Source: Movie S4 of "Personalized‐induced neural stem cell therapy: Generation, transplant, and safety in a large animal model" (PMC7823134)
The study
The authors convert dog skin fibroblasts into induced neural stem cells (iNSCs) using SOX2, engineer them to carry candidate anticancer payloads (the secreted ligand TRAIL and the enzyme thymidine kinase, TK), and test them in culture, in mice and in healthy dogs.

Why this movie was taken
It is part of the culture tests of the TRAIL payload alone. Canine iNSCs (green; eGFP fused to TRAIL) are mixed in one dish with MDA-MB-231-Br cells (red; mCherry), a human breast cancer line isolated from brain metastases. The iNSCs are named TRAIL+/TK−, meaning no prodrug was given to activate TK. The TK construct also carries mCherry, but the label assigns red to 231-Br. Single fluorescence field, 49 frames; Methods give 24 h of serial imaging for this assay, but no clock is printed and neither the frame interval nor this movie's cell ratio is stated. Scale bar 200 µm.

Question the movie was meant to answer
What happens over time to the tumour cells and the iNSCs, in number, shape and position, when they share a dish?

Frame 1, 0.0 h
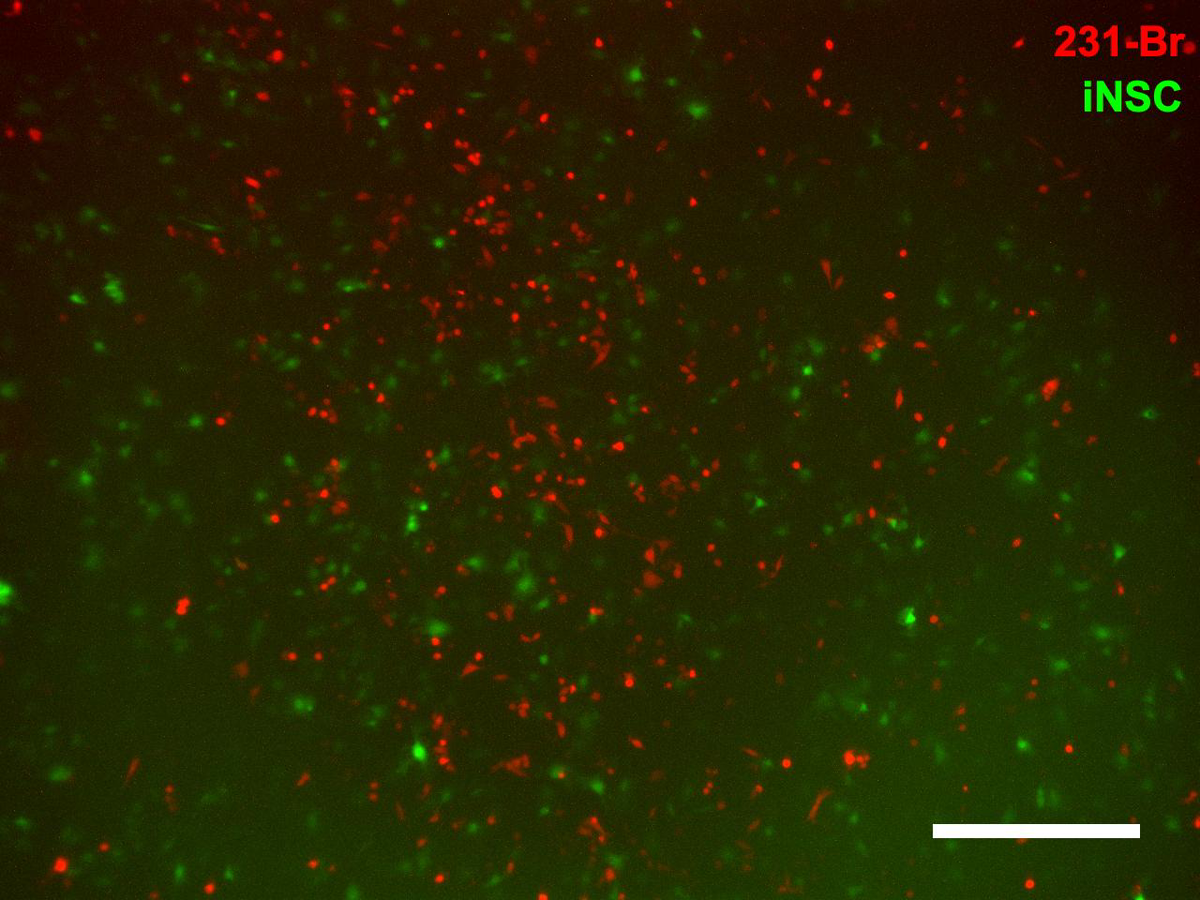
Two cell populations share this dish: human 231-Br breast cancer cells, marked by mCherry, and canine iNSCs that make TRAIL fused to eGFP. In other work, TRAIL binds the death receptors DR4 and DR5 on tumour cells, which recruit FADD and caspase-8 and trigger executioner caspases, so the cell rounds, blebs and breaks up. Many normal cells resist it, helped by decoy receptors and c-FLIP. Because the ligand is secreted, killing should not require contact. With no prodrug, TK should be idle, so the test is whether TRAIL alone removes the tumour cells while its producers survive.

At the start the populations are intermingled, and many tumour cells lie within a few cell diameters of an iNSC. The tumour cells are numerous and mixed in shape: some are attached and spread as spindles or polygons, while many are compact and round. The round ones could be still settling after seeding, dividing or already dying; one frame cannot tell. The iNSCs vary widely in eGFP, probably reflecting unequal expression or retention of the fusion, though many are also out of focus. A few extend short processes, so at least some are attached. The diffuse eGFP-channel haze cannot be read as a TRAIL gradient, since uneven background would look the same.

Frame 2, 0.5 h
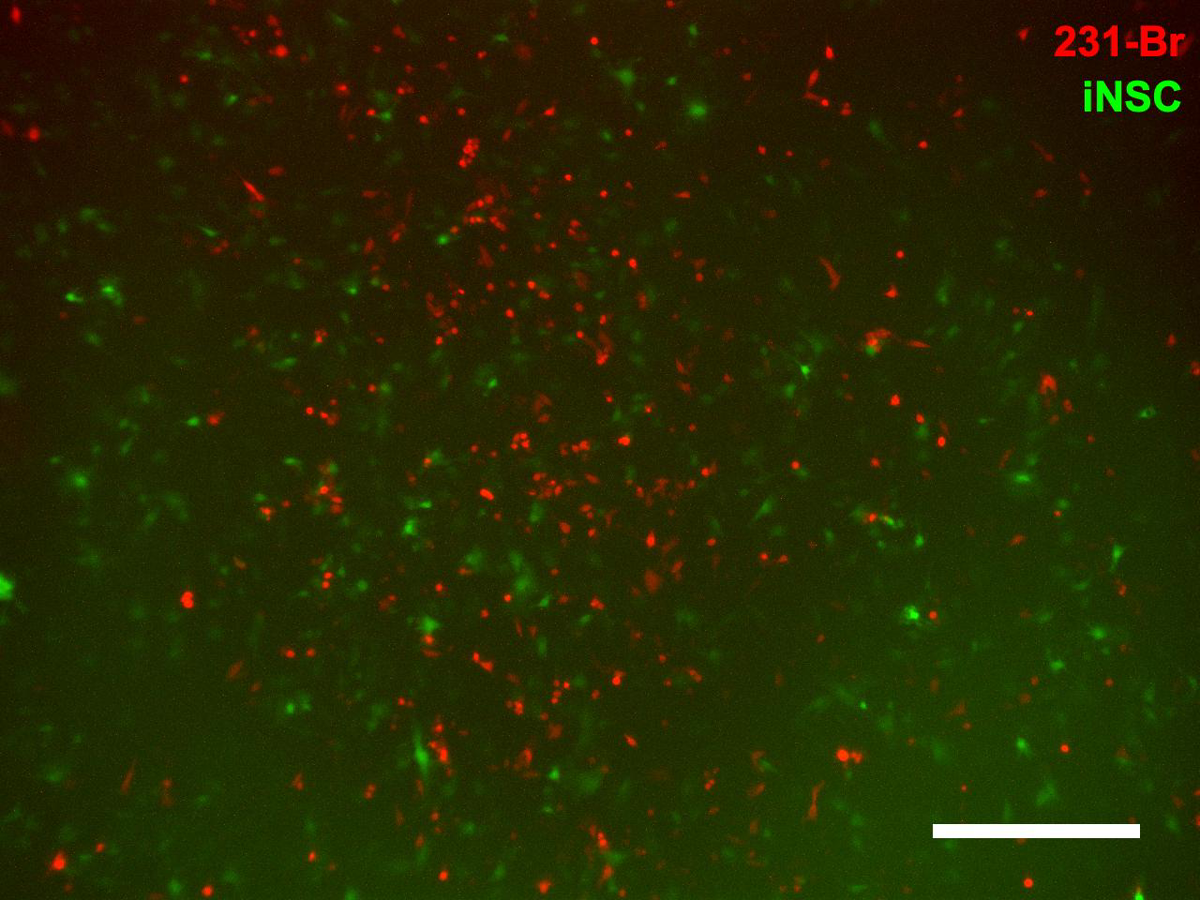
The cells are mostly changing shape rather than disappearing, and the two populations show different tendencies. Several iNSCs are spreading: a bright, compact one low in the field has stretched into a spindle, and another has drawn out a tapered process. That takes working adhesions and a dynamic cytoskeleton, so these TRAIL producers look alive and still settling in.

Tumour cells are mixed. In the crowded centre some branched or spread cells have pulled in, one group now forming a tight cluster of round bodies, while others elsewhere have lengthened or kept their spindle form. The retraction could be early apoptosis, in which caspase-cleaved ROCK1 drives actomyosin contraction and blebbing, but motility or mitotic rounding would look similar at this spacing. One bright, round tumour cell is no longer at its place; loose attachment or spreading is as likely as death. Overall tumour number looks little changed, so killing is not yet established.

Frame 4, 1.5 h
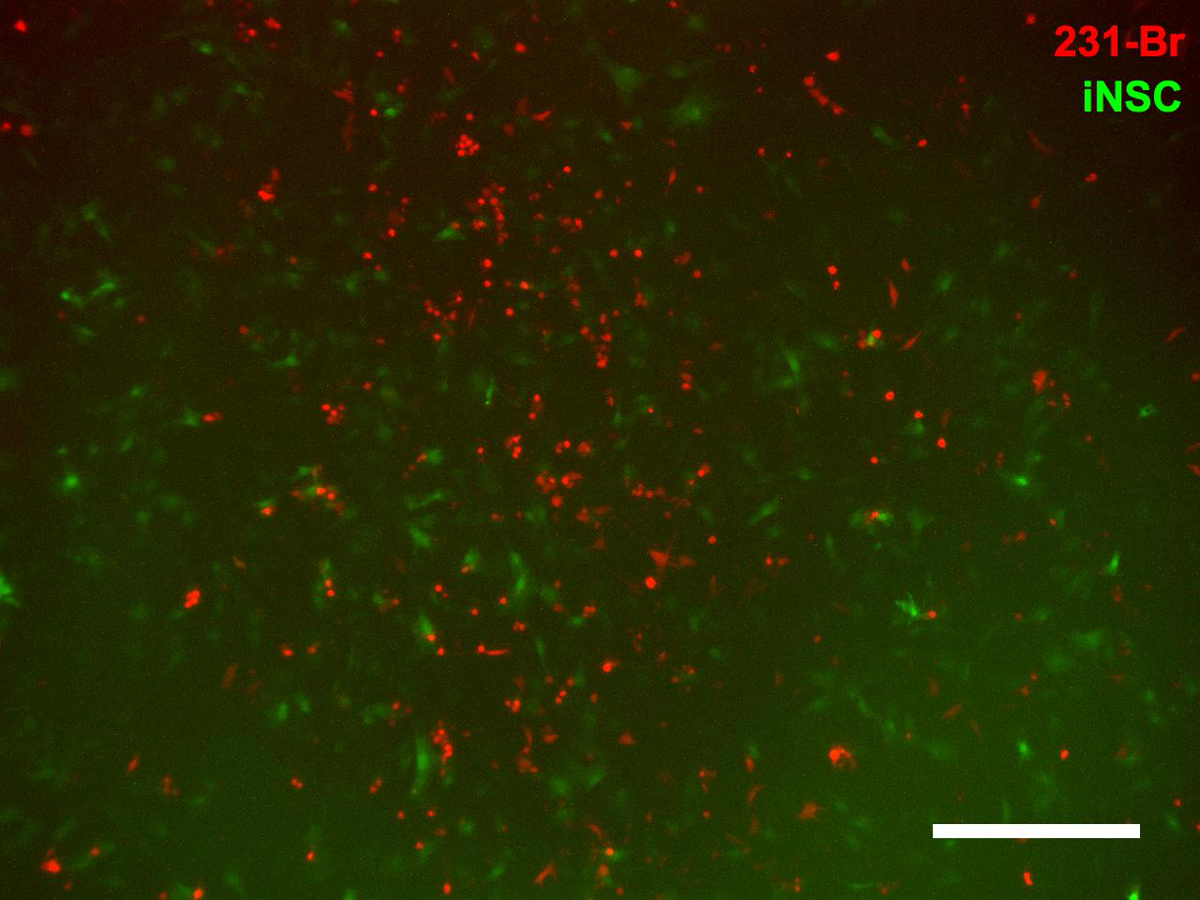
More tumour cells are now pulling in and rounding, while the iNSCs keep spreading, so the two populations are diverging. In the crowded centre, a branched group that was still extended half an hour earlier has become clumps of round bodies, and a nearby elongated group is now a beaded chain. At the upper left, a spindle has shortened into a compact body.

Because these cells were already spread, delayed settling cannot explain their retraction, and mitosis should round only a small fraction in an hour. Caspase-driven contraction is therefore more likely than before, though unproven without a caspase reporter or an iNSC-free control. The bodies still hold mCherry, so most have not yet lost membrane integrity; some may be fragments, making counts unreliable. Several spindle and polygonal tumour cells persist, probably reflecting uneven TRAIL exposure or sensitivity.

Among the iNSCs, a compact cell at the lower right has grown branching processes and others have lengthened, evidence that these TRAIL producers tolerate the culture so far.

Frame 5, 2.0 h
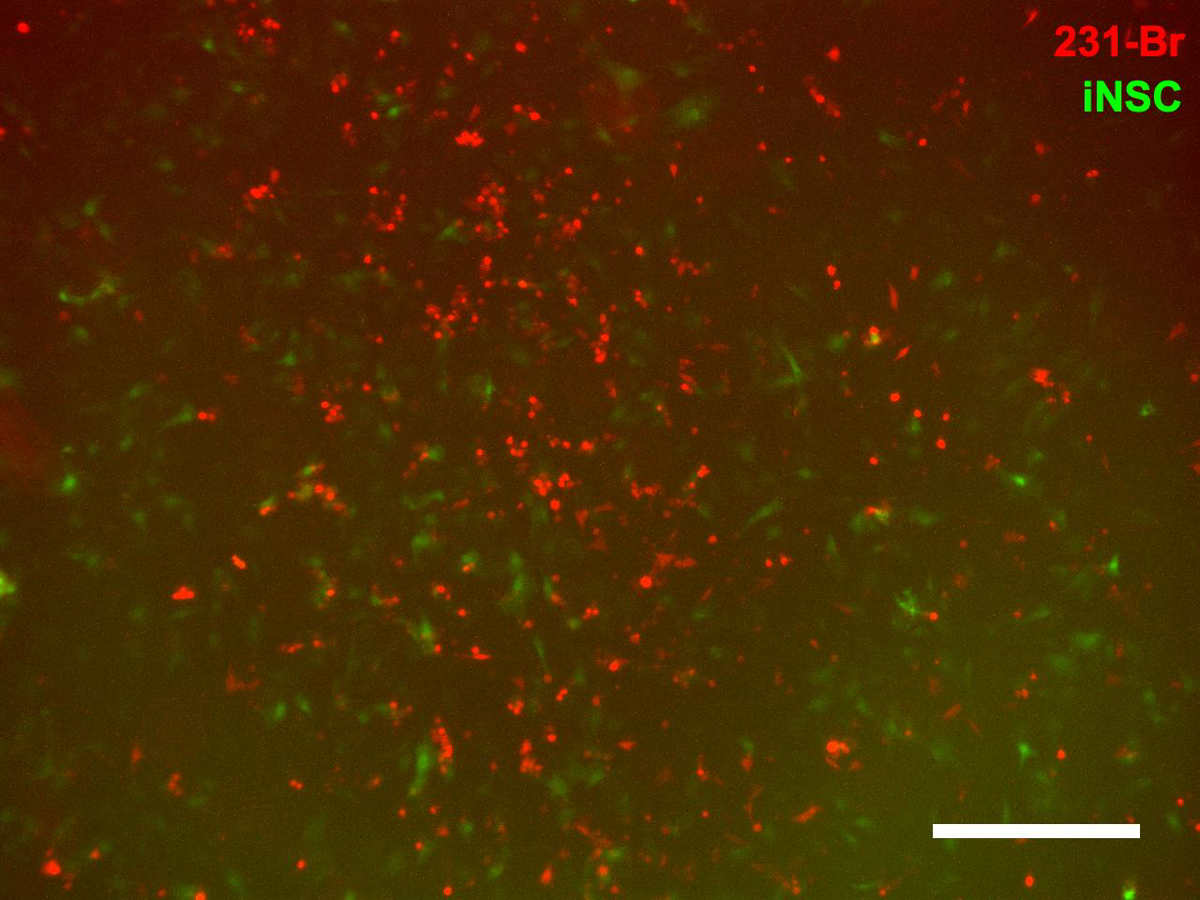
Rounding is spreading through the tumour population, still without clear loss of cells, while the iNSCs hold their shape. Near the upper centre, a spread polygonal tumour cell has given way to a few small round bodies, and a spindle at the upper right has pulled into a compact one. At mid-left, a faint elongated cell is now short and bright. Repeated conversion in separate places fits a diffusible signal such as TRAIL, with caspases probably driving contraction, though neighbouring cells could also have moved in. The overall mCherry background has risen, so brighter tumour cells do not mean more protein or more cells.

The response is uneven: at the lower right, a polygonal tumour cell has lengthened instead of rounding. A round tumour cell touching the branched iNSC keeps its mCherry, so contact has not brought rapid lysis there. That iNSC stays branched, and another below it has extended a tapered process, so the producers still look healthy.

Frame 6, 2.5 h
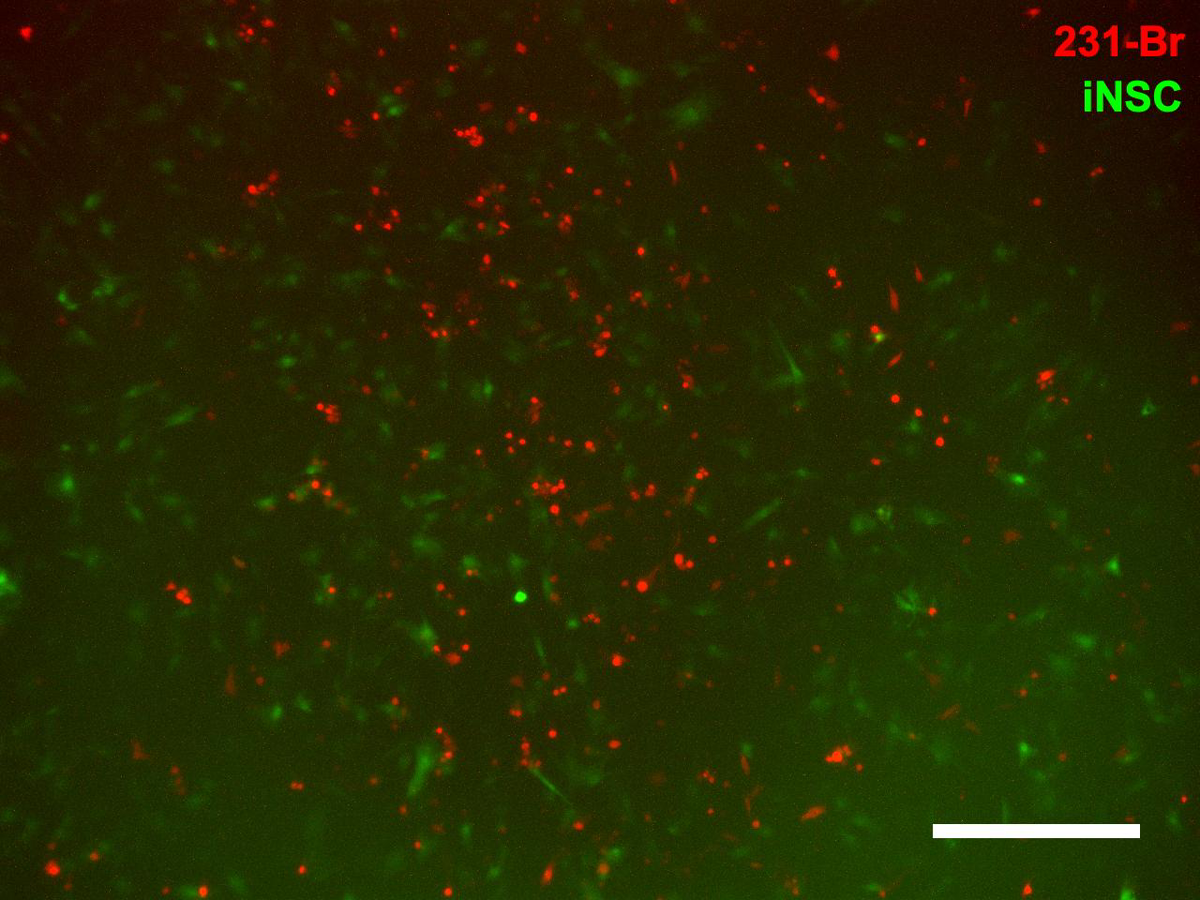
Some tumour cells now appear to be passing from rounding to loss of mCherry. At the lower right, one bright round cell has faded while others nearby stay bright, and most of the mCherry overlying an iNSC at mid-right is gone. Late membrane rupture would release soluble mCherry this way, though detachment or a focus shift could look the same. The mCherry background also fell, so general dimming is not evidence of death.

Contraction continues: below centre, an irregular spread tumour cell has been replaced by bright round bodies, and a spindle beside a round cell at the lower right has given way to a tight cluster. Other spindles persist, and the round tumour cell touching the branched iNSC still holds mCherry, so responses remain uneven.

Most iNSCs keep their shape, and one near the bottom has become a long, thin spindle. A very bright, round eGFP cell has appeared near centre; it could be a dividing, dying or drifting iNSC, so it does not yet indicate producer toxicity.

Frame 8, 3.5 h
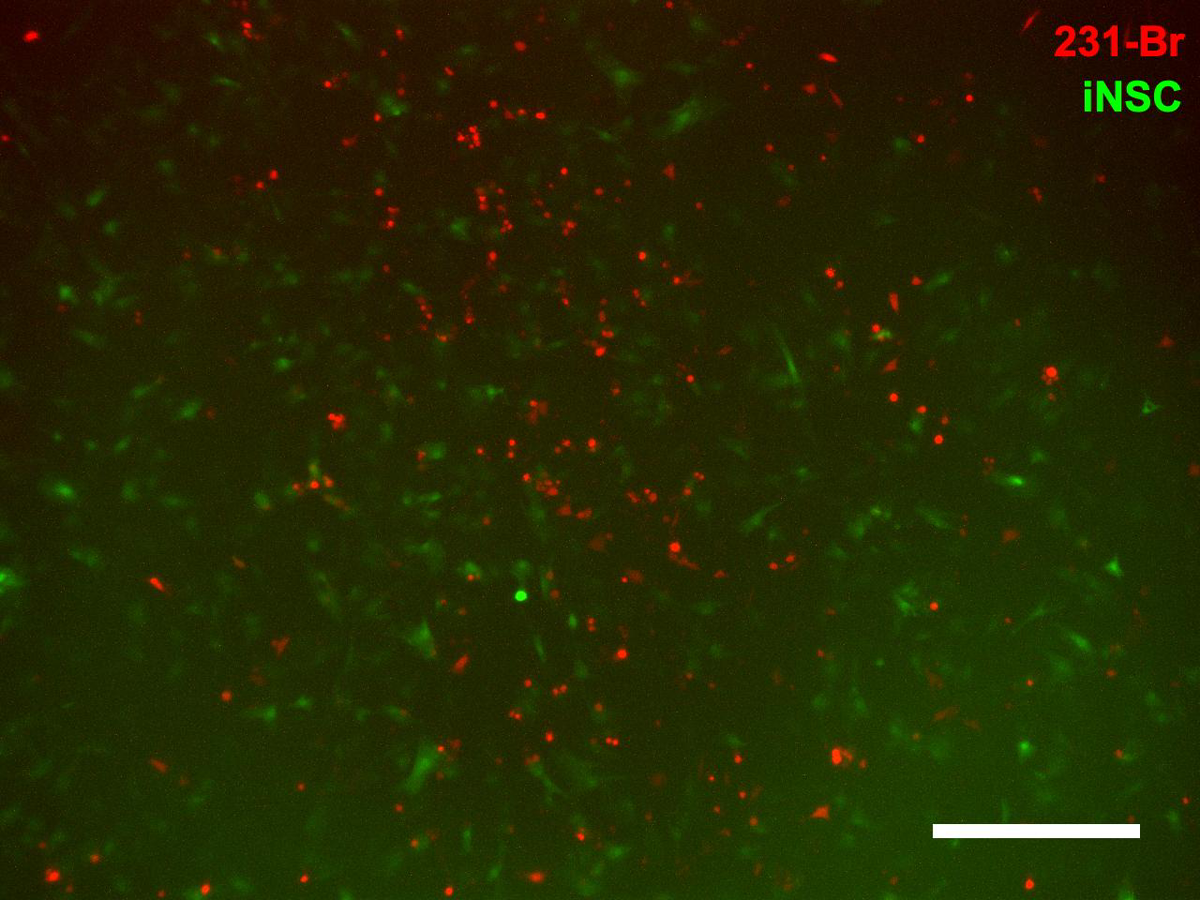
The tumour population is now shrinking as well as contracting: the area covered by mCherry-bright cells has fallen by about a fifth since 2.5 h, while the area covered by eGFP-marked iNSCs is unchanged. The losses are scattered and neighbours stay bright, so they fit individual cells leaking their contents or detaching, probably late in apoptosis, better than general dimming. At the lower right, spindles have become small round bodies; at the right edge, an irregular cell is now a round body fringed by smaller ones, consistent with apoptotic blebbing.

Neither rounding nor fading is always death, however. Near centre, a large round cell held its shape for half an hour, then became a broad, dim patch beside a small body that was already there, and the round cell beside the central cluster broadened as it dimmed; both may be flattening, which thins the mCherry. Two clusters, at the left and lower centre-left, became spindles, so they recovered or never entered apoptosis. Below centre, a cell that rounded at 3.0 h is now two equal round bodies, which fits division as well as fragmentation.

Most iNSCs remain spread, some with broader processes. The round, eGFP-bright one has stayed put for an hour, making drift less likely; its fate is unresolved.

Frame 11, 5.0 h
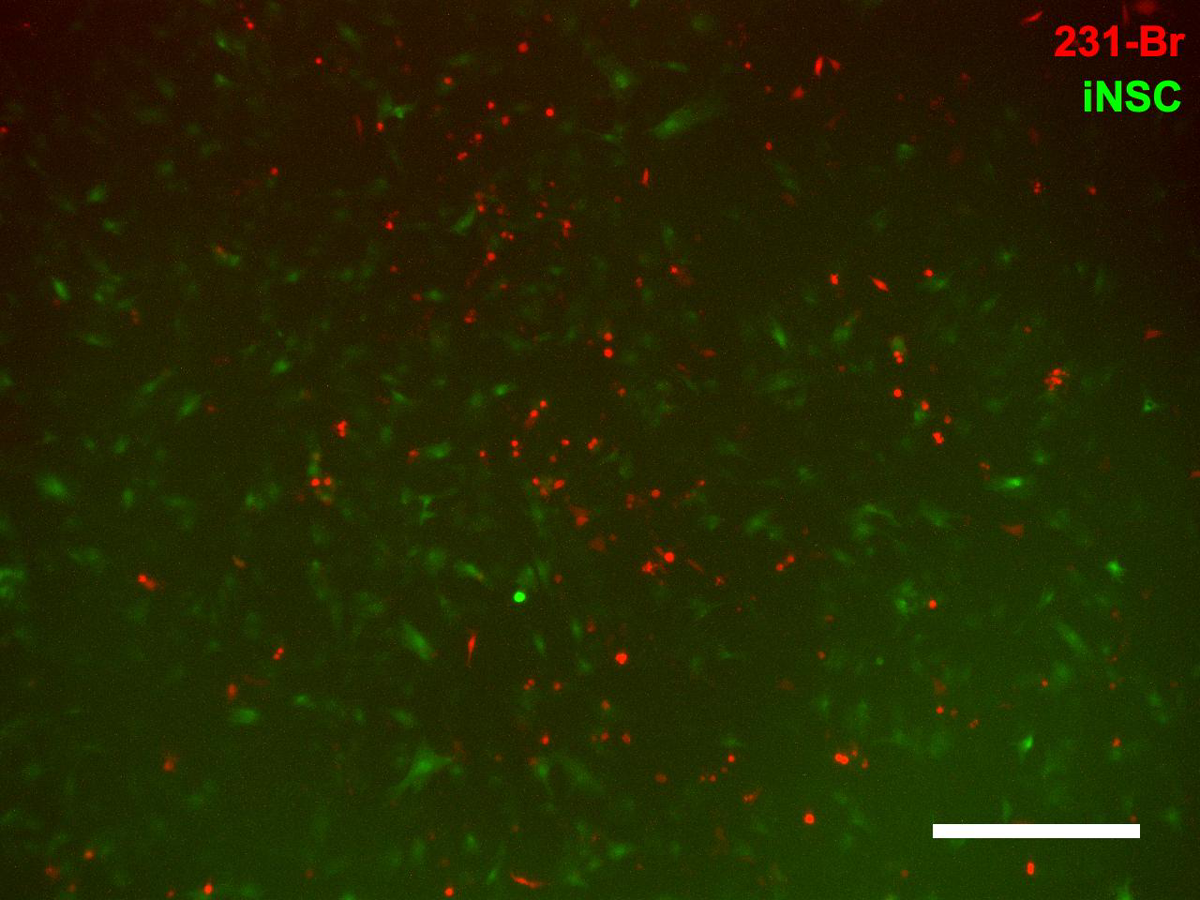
The tumour population is now falling quickly, with about a third fewer mCherry-bright bodies than at 3.5 h and roughly half the number present at the start; the fall is steepest in the crowded upper centre. Bright round cells right of centre vanish within half an hour while neighbours stay bright, so dimming alone cannot explain it. Late membrane rupture or detachment of dying cells probably can. At the right edge, the round body with a fringe has become a cluster of several small bodies, strengthening the case for apoptotic fragmentation. New cells are still contracting: near the bottom, a triangular cell stayed spread until 4.5 h, then became a bright sphere.

Some tumour cells remain viable. Near centre, the cell that had flattened rounds at 4.0 h and then spreads again as a polygon. Below centre, the two equal bodies lengthen and have moved apart by 5.0 h, so they were probably daughters of a division. Right of upper centre, a spindle rounds and lengthens again within an hour, more like motility than death.

Most iNSCs remain spread, and one near the bottom now has broader, branching processes. Another right of centre lost its long tail, probably by retraction during migration. The round, eGFP-bright cell has stayed round for 2.5 h, long for ordinary mitosis, so injury or poor attachment is more likely.

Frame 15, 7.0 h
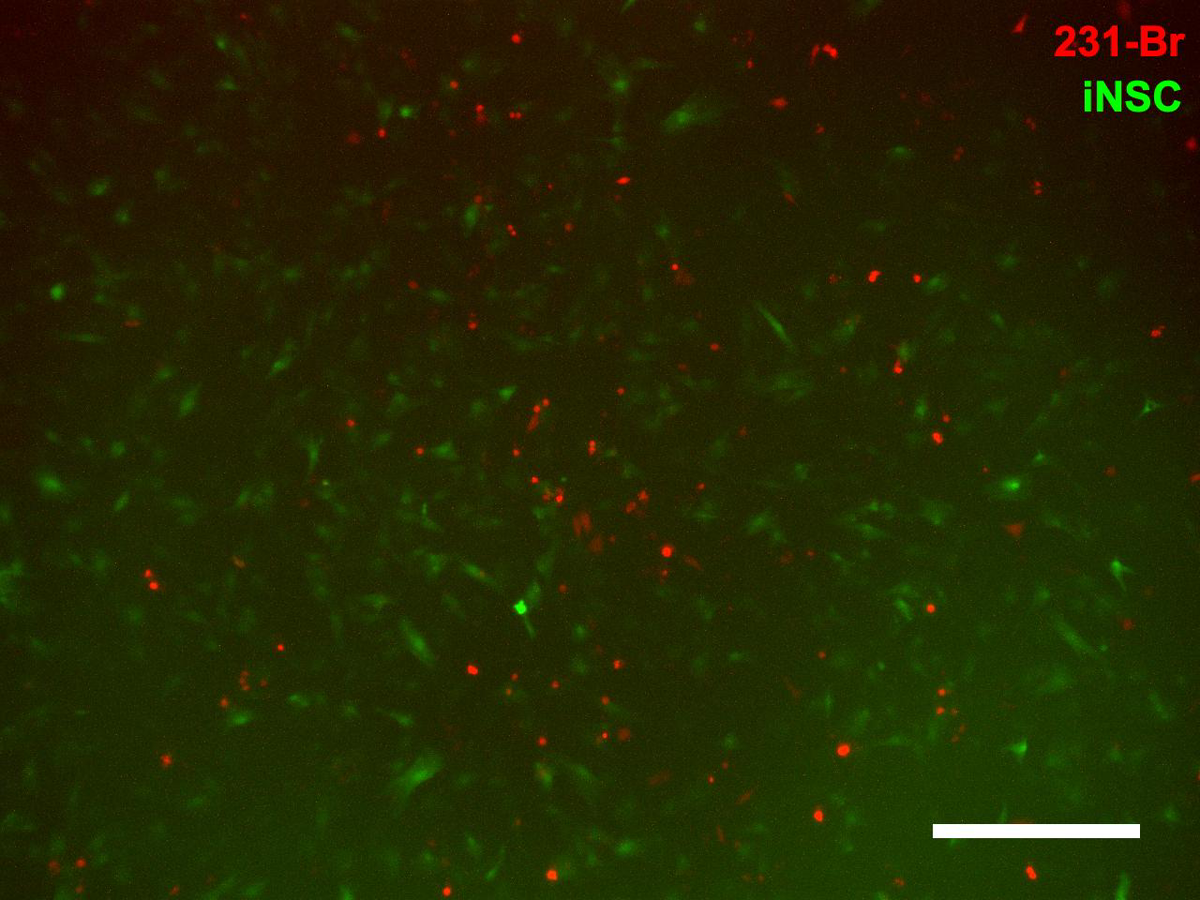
Tumour-cell loss is now clear: far fewer mCherry-bright bodies remain, especially in the upper centre, while the iNSCs persist in similar numbers. The fringed body at the right edge has gone within an hour, completing a sequence of rounding, fragmentation and loss that fits apoptosis. Two round cells beside an iNSC at mid-left also vanish; rupture or detachment could explain either.

Other cells are entering the process later. Below centre and near the bottom, spindles have pulled into bright spheres, and a long, curved cell at the lower left stayed extended until 6.5 h, then became beaded. Staggered entry suggests cells differ in TRAIL exposure or in their caspase threshold. At the right, one spindle rounded, then became paired bodies, which could be division rather than blebbing. Some dim, spread tumour cells persist near centre.

One iNSC right of centre has elongated into a thin spindle. The round, eGFP-bright iNSC turns lobed at 7.0 h, either beginning to spread or blebbing.

